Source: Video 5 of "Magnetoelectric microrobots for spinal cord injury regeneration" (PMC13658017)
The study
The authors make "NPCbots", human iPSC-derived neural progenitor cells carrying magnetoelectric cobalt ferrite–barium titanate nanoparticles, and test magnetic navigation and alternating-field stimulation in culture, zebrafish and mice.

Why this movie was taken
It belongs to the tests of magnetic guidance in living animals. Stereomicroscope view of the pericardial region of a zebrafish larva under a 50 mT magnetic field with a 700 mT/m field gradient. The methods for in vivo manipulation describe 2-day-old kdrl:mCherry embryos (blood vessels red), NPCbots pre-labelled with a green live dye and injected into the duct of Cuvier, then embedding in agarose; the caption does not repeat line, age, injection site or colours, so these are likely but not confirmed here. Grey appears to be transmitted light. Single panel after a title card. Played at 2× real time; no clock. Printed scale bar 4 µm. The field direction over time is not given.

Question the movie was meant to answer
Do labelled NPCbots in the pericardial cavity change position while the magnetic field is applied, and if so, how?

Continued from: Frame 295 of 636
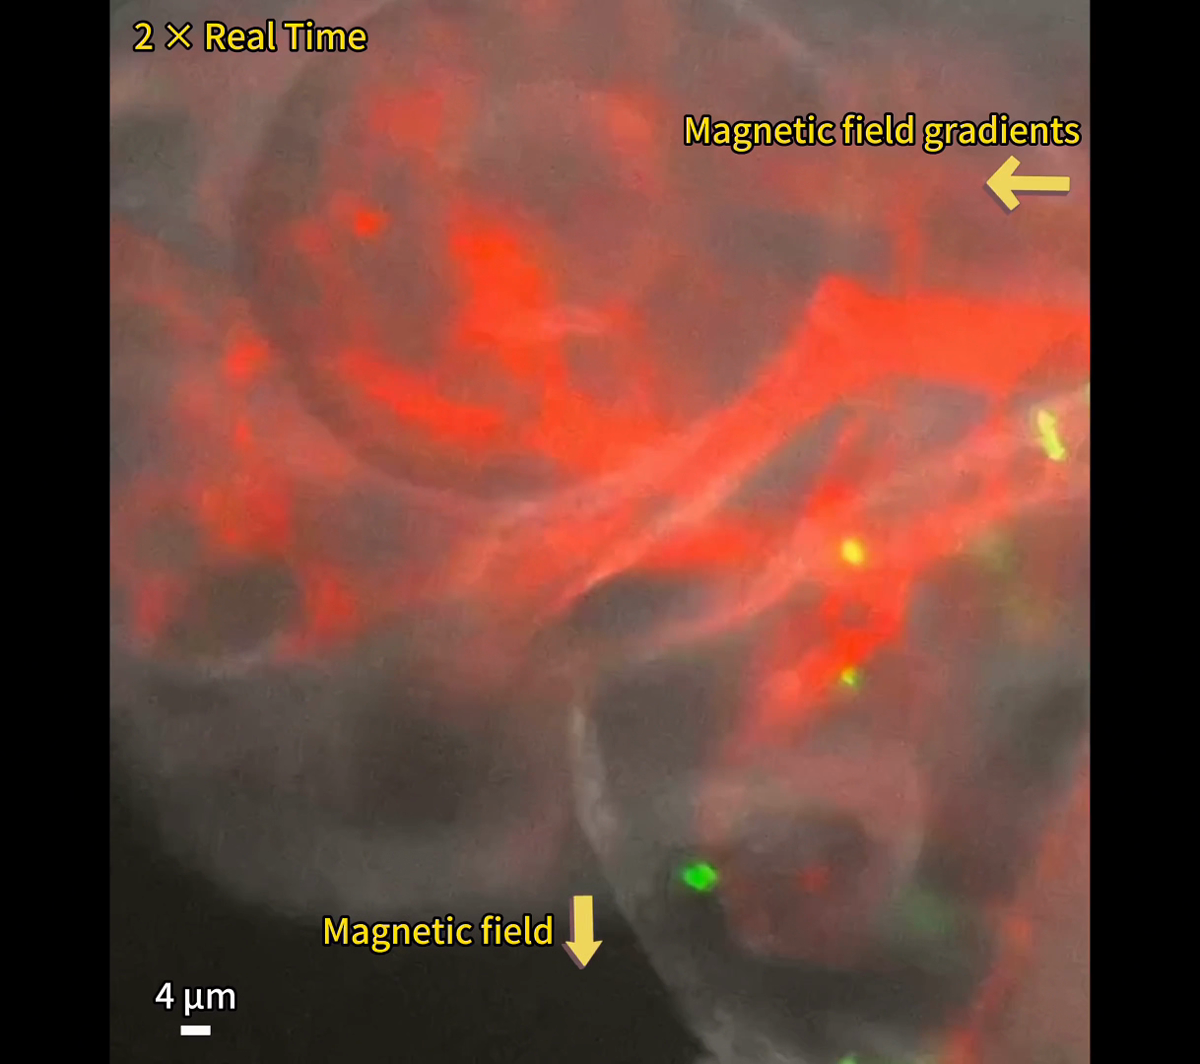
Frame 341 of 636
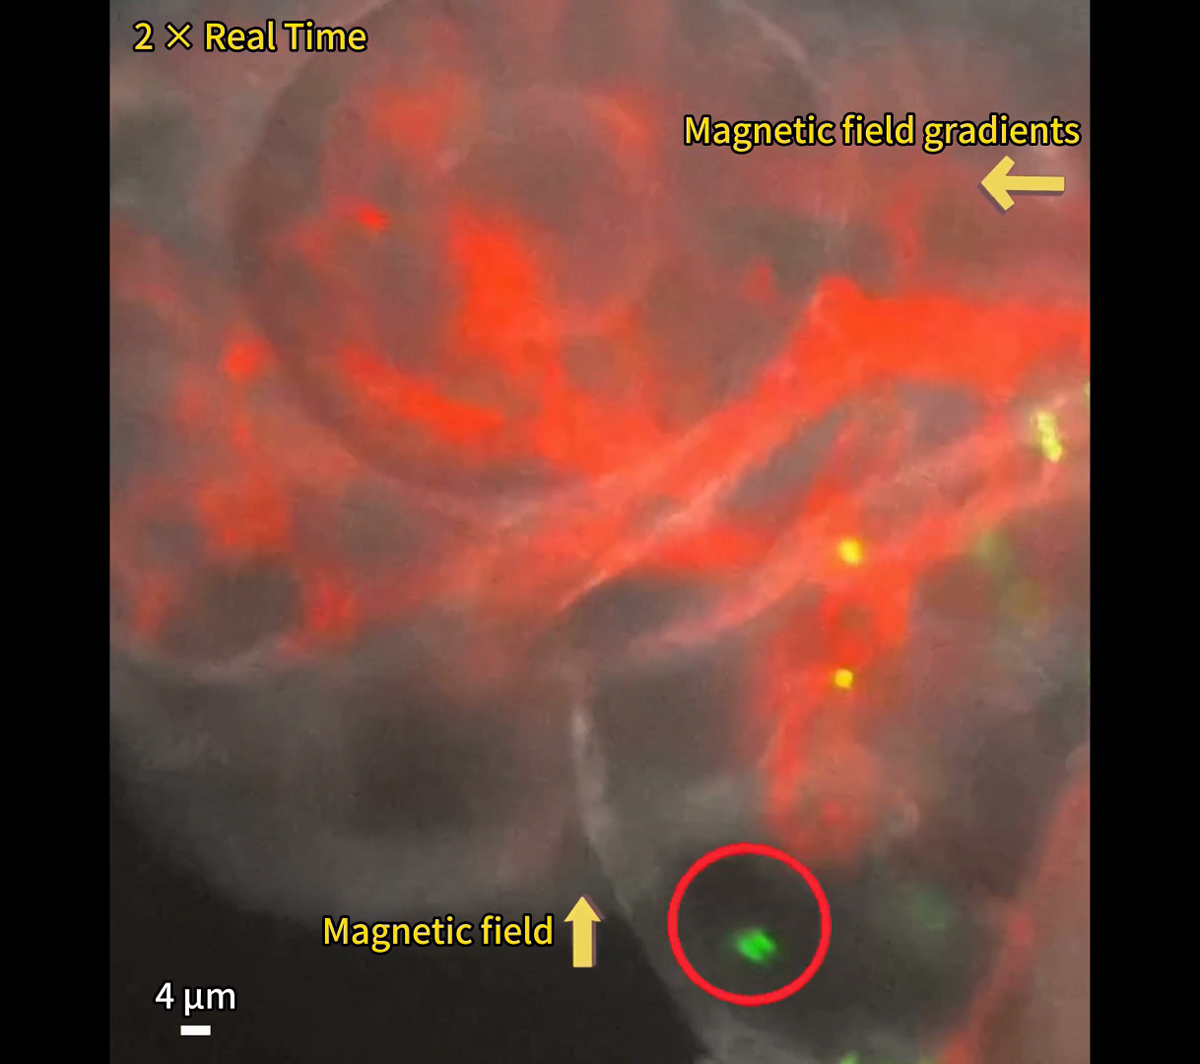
The joined NPCbots finish their descent and come to rest low in the pericardial cavity, ventral to the ventricle's tip. This last part covers nearly as much distance tailward as ventrally, about two cell lengths each way, so it runs against the marked gradient. The pericardial wall slopes the same way, but the pair stops a few cell lengths clear of the visible wall, so deflection by that wall is doubtful unless they touch it at another depth; the local force may not follow the arrow.

The pair then stays within a small fraction of its length through nine successive images while the ventricle appears contracted, filled and contracted again. Near the roof it held in the same way, and here no boundary in this view explains it. A balance of magnetic pulls, contact with the side wall of the sac or sheltered fluid could each hold it. The labelled body shows two lobes side by side, which supports two joined cells, although blur from a change in depth can also split an outline. Its tilt hardly changes.

The marked field has just reversed to point dorsally, and the pair has not yet risen. A second rise would make chance stirring less likely.

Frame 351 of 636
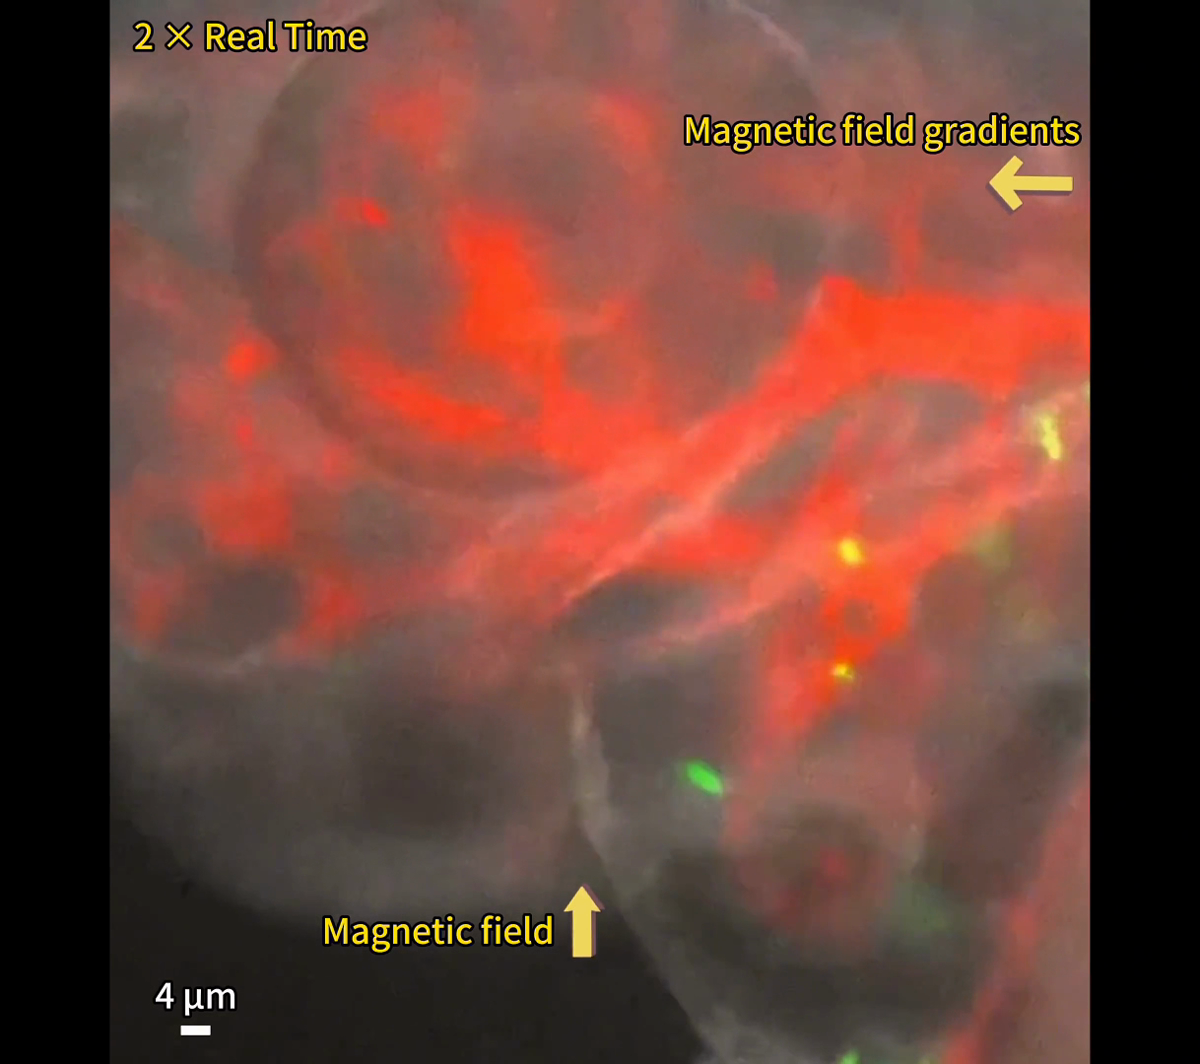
The circled NPCbot pair makes its second dorsal rise, leaving its low resting place and reaching the space in front of the ventricle, more than four of its own lengths away. It again follows the marked field, this time with a clear headward shift along the gradient. Rise, fall and rise, each soon after a reversal, make chance stirring less likely and show that the pair was not firmly attached where it rested.

The response is not immediate: the pair is still in place in the first new image after the reversal and has moved by the second. Flow is not excluded, because the ventricle also changes shape across this step, but images this sparse may come from different beats and cannot show whether its tip pushed fluid upward.

The labelled body turns as it travels, changing from a broad two-lobed outline to a single slender, tilted one. It still does not line up with the marked field, so the marking gives its travel, not its orientation.

The lower held NPCbot moves by a fraction of a cell and has no simple link to filling within these few images.

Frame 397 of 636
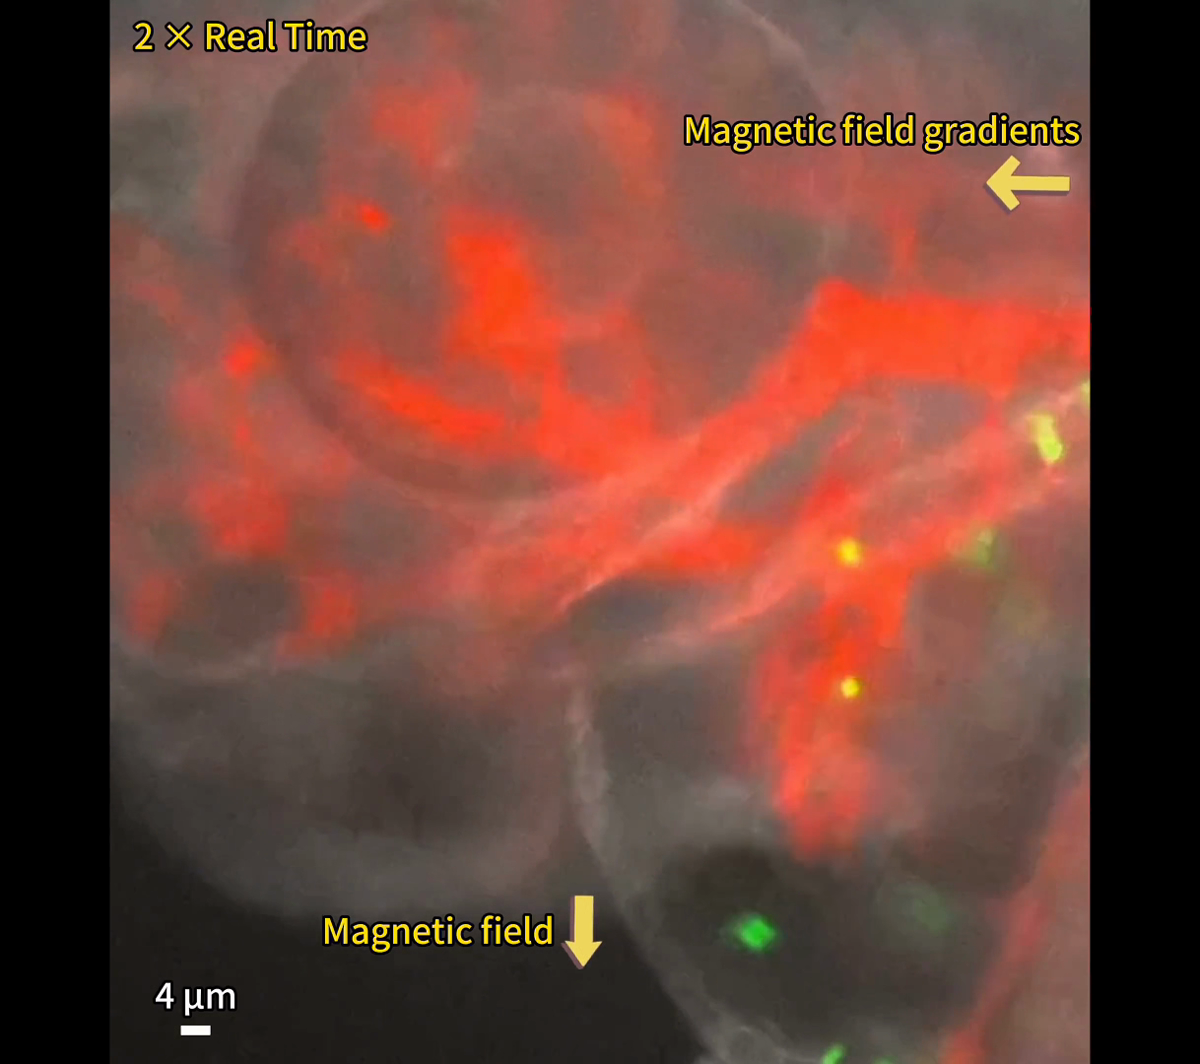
The circled NPCbot pair completes its second rise, holds near the cavity roof, and makes a second descent once the marked field points ventrally. It holds the high position through four successive images while the ventricle appears contracted and then refilled, so these changes in the heart do not dislodge it. In the first new image after the reversal it has moved ventrally and headward, past the widened ventricle; in the next it lies below the tip, having swung tailward, and there it stays as the ventricle widens and narrows again.

The repeat of both the descent and its curved path makes chance transport by cardiac flow unlikely. I would not go further from heart phase, because new images arrive only about every six frames and may sample different beats. Wall motion, flow around the chamber or the sloping pericardium could bend the path. The marked gradient stays headward throughout, so by itself, without a change in the cells' moments or another drive, it would not reverse the travel.

The signal at the cavity floor also shifts during the descent, by about half a cell length headward and slightly dorsally, so it moves a little without following the pair. The signal behind the ventricle barely moves.

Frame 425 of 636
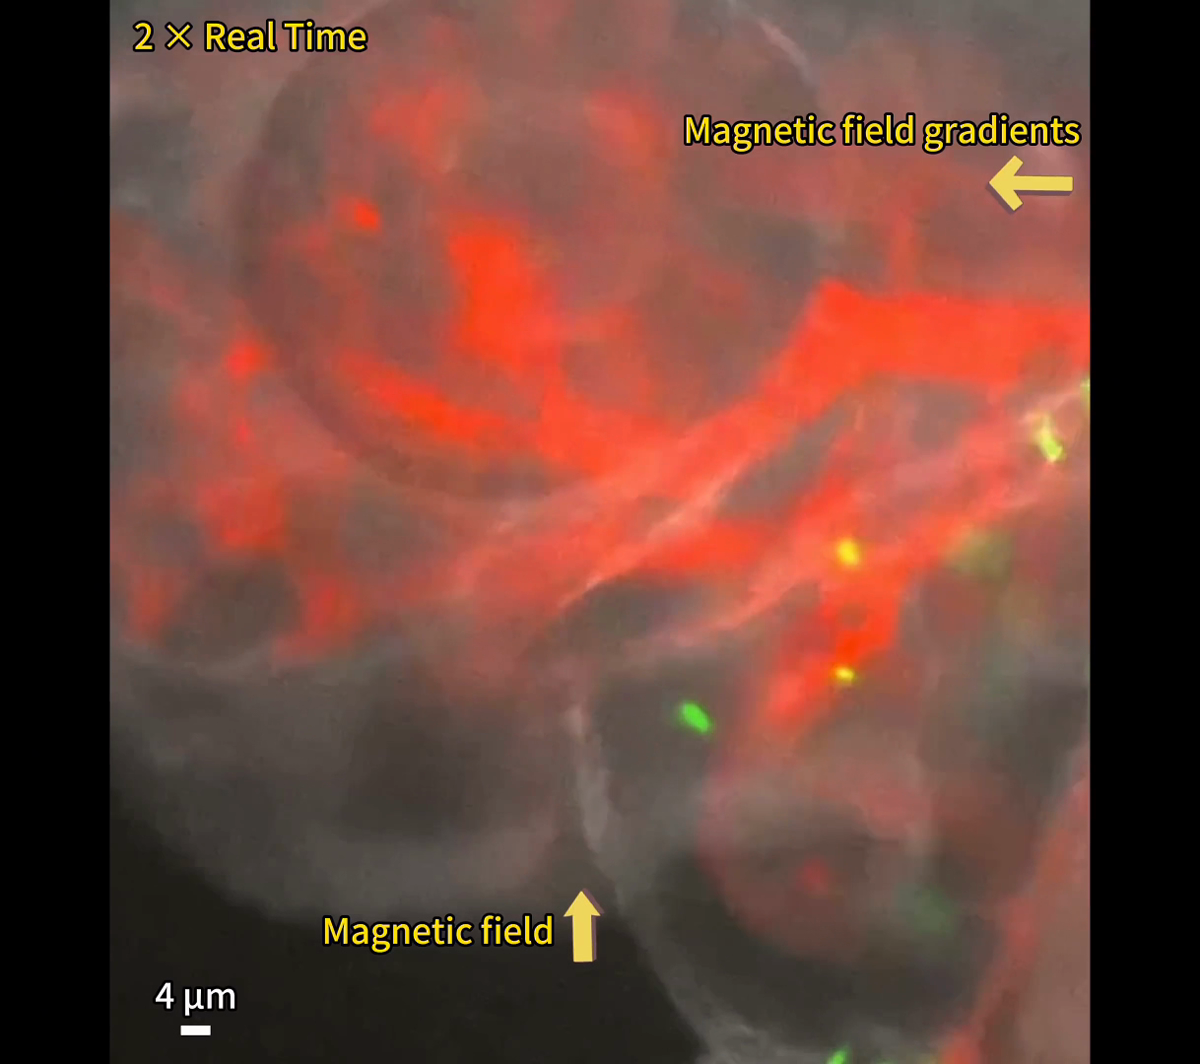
The circled NPCbot pair makes its third dorsal rise, repeating its response when the marked field returns to dorsal. It keeps its low place while the ventricle goes from contracted to filled under the ventral field. In the first new image after the reversal it lies about five of its own lengths more dorsal, with a smaller headward shift, and it then settles near the roof and holds there while the ventricle contracts and refills. All five marked directions so far have been followed within one or two new images, and the repeatability makes steering more convincing.

The heart may still act on the pair. In these images its outline looks blunt or level when the ventricle is contracted and steeper and longer when filled, so the beat may rock it without carrying it away. Earlier holds near the roof did not show that link, so it is tentative.

The ventricle looks partly emptied in the image where the pair first appears high. Emptying could open a path past the chamber, but images this sparse cannot show whether it did. The labelled signal at the floor ends close to where it began.

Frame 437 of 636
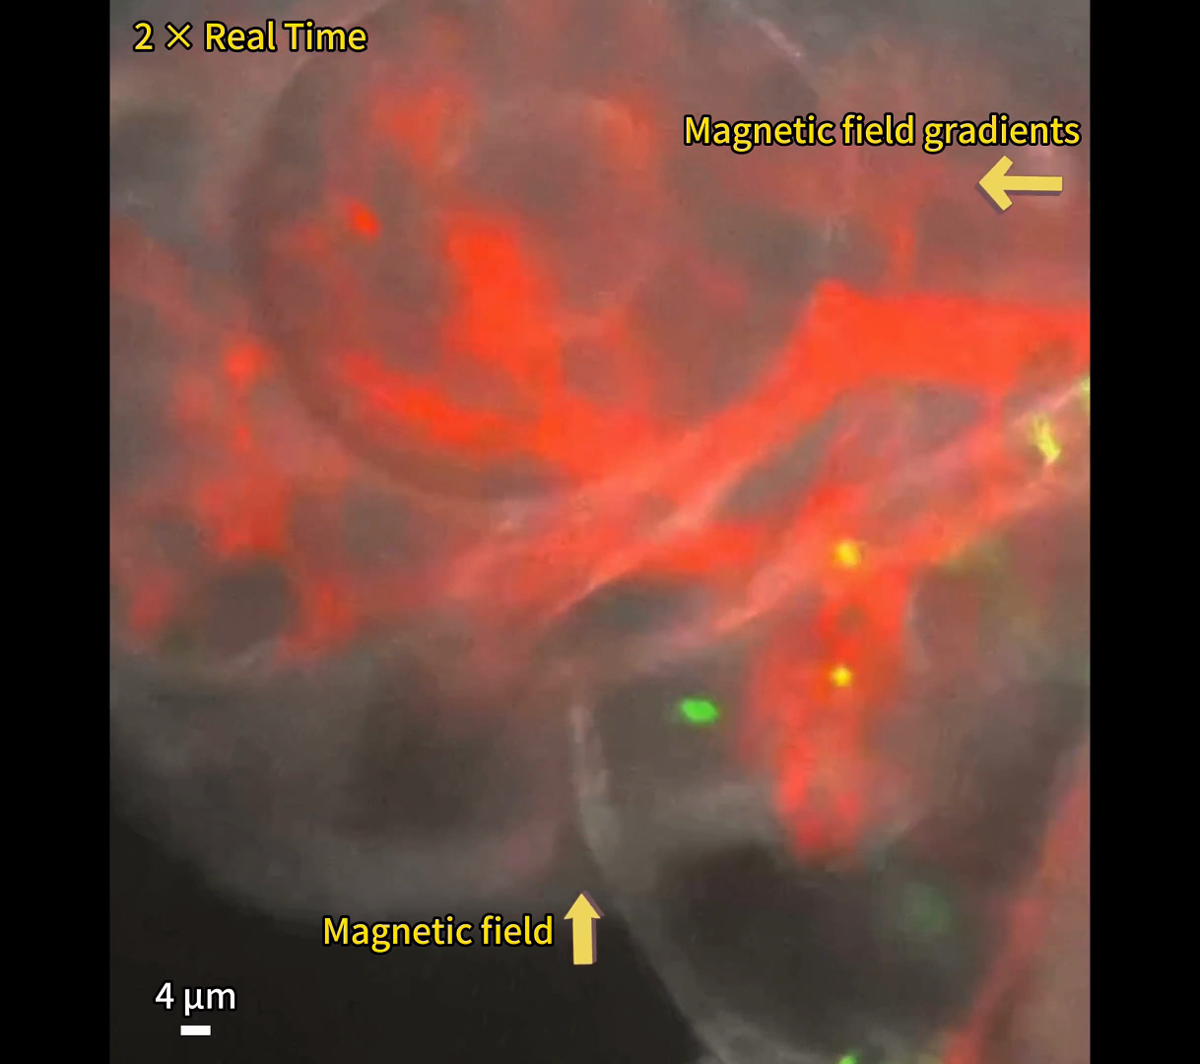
The joined NPCbots keep their high position in front of the heart while the ventricle empties, with the marked field still pointing dorsally. The chamber goes from a wide, pale sac to a half-emptied shape and then to a short, dense endocardial column, yet the pair shifts by only a small fraction of its own length. These changes in ventricle shape therefore do not carry it through the cavity, which favours a magnetic hold against drag or a nearby boundary, although sheltered fluid or temporary adhesion is still possible.

The pair does turn from steep to nearly level, mainly in the last step. The marked field has not changed, so local fluid shear from the contracting wall is a likely cause, though a rotating field, which a fixed arrow would not show, could also turn it. It can evidently pivot where it sits.

The view refreshes only about every six frames. Zebrafish hearts at two to three days beat about 137–171 times a minute (PMC13262856), so at twice real time and ordinary video rates each new image probably comes about one beat after the last, and the sequence of shapes need not be a single contraction.

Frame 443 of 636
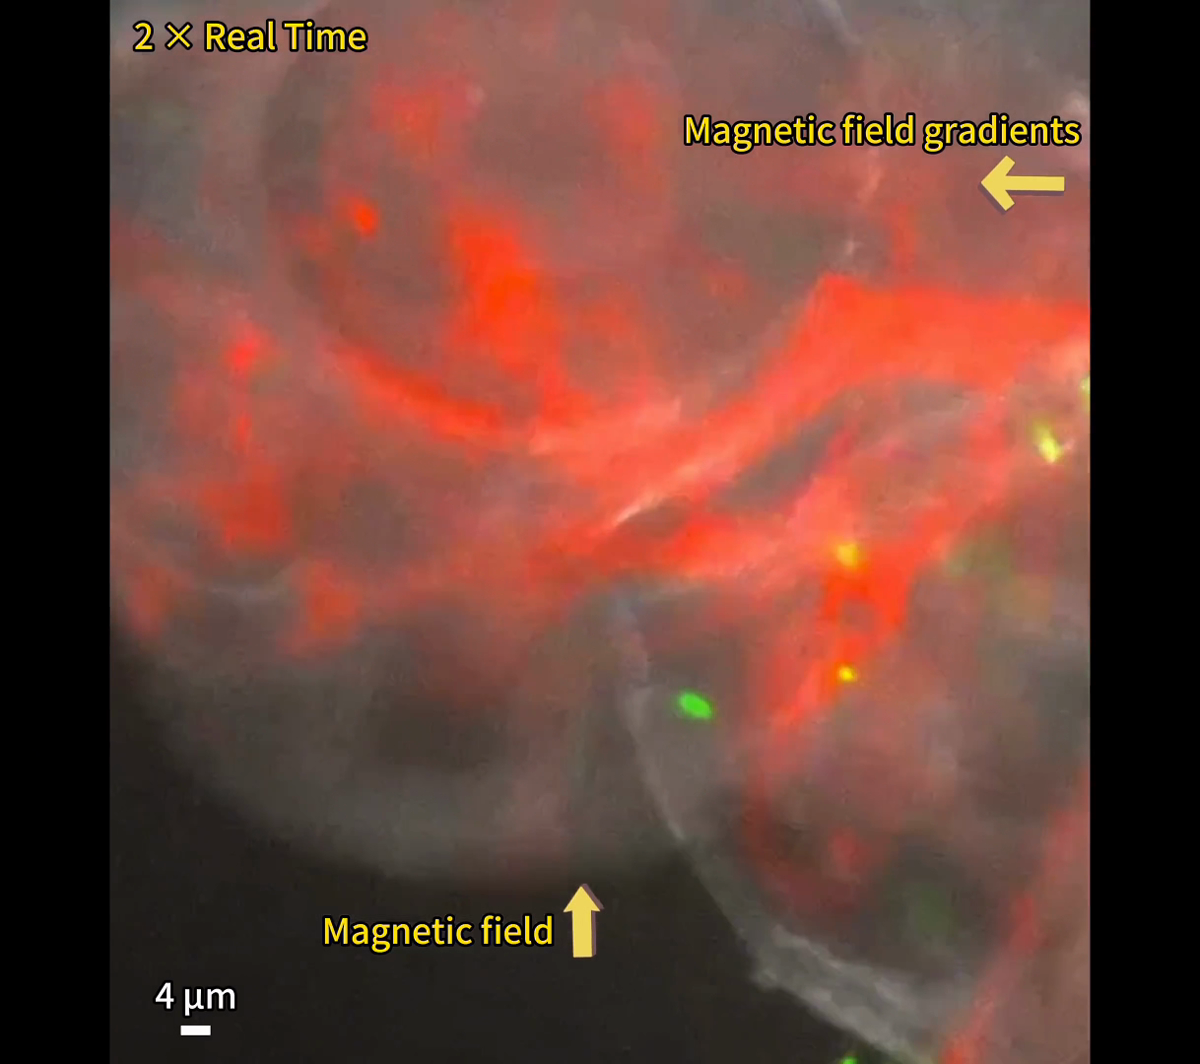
The joined NPCbots keep their place near the cavity roof as the ventricle goes from contracted to filled, still under a dorsal field marking. The dense endocardial column gives way to a wide, pale sac reaching deeper into the cavity, yet the pair moves by only a fraction of its length. It does tilt, its tail-side end now pointing downward. With the marked field unchanged, shear from the expanding chamber may turn it while magnetic pull, a nearby boundary or sheltered fluid holds it.

The pericardial wall in front of the pair now appears farther tailward, roughly halving the gap, but the narrower gap does not show that the pair was pulled toward the wall. The eye's outline and lower jaw region shift dorsally and tailward with the wall, while the vessels inside the eye, the main vessels and the held NPCbots barely move. One tissue cannot slide past its own vessels like this, so the transmitted-light image was probably captured after the larva or the view had shifted and the fluorescence before. The lower held NPCbot hardly responds to this filling, so its coupling to the heart wall is loose.

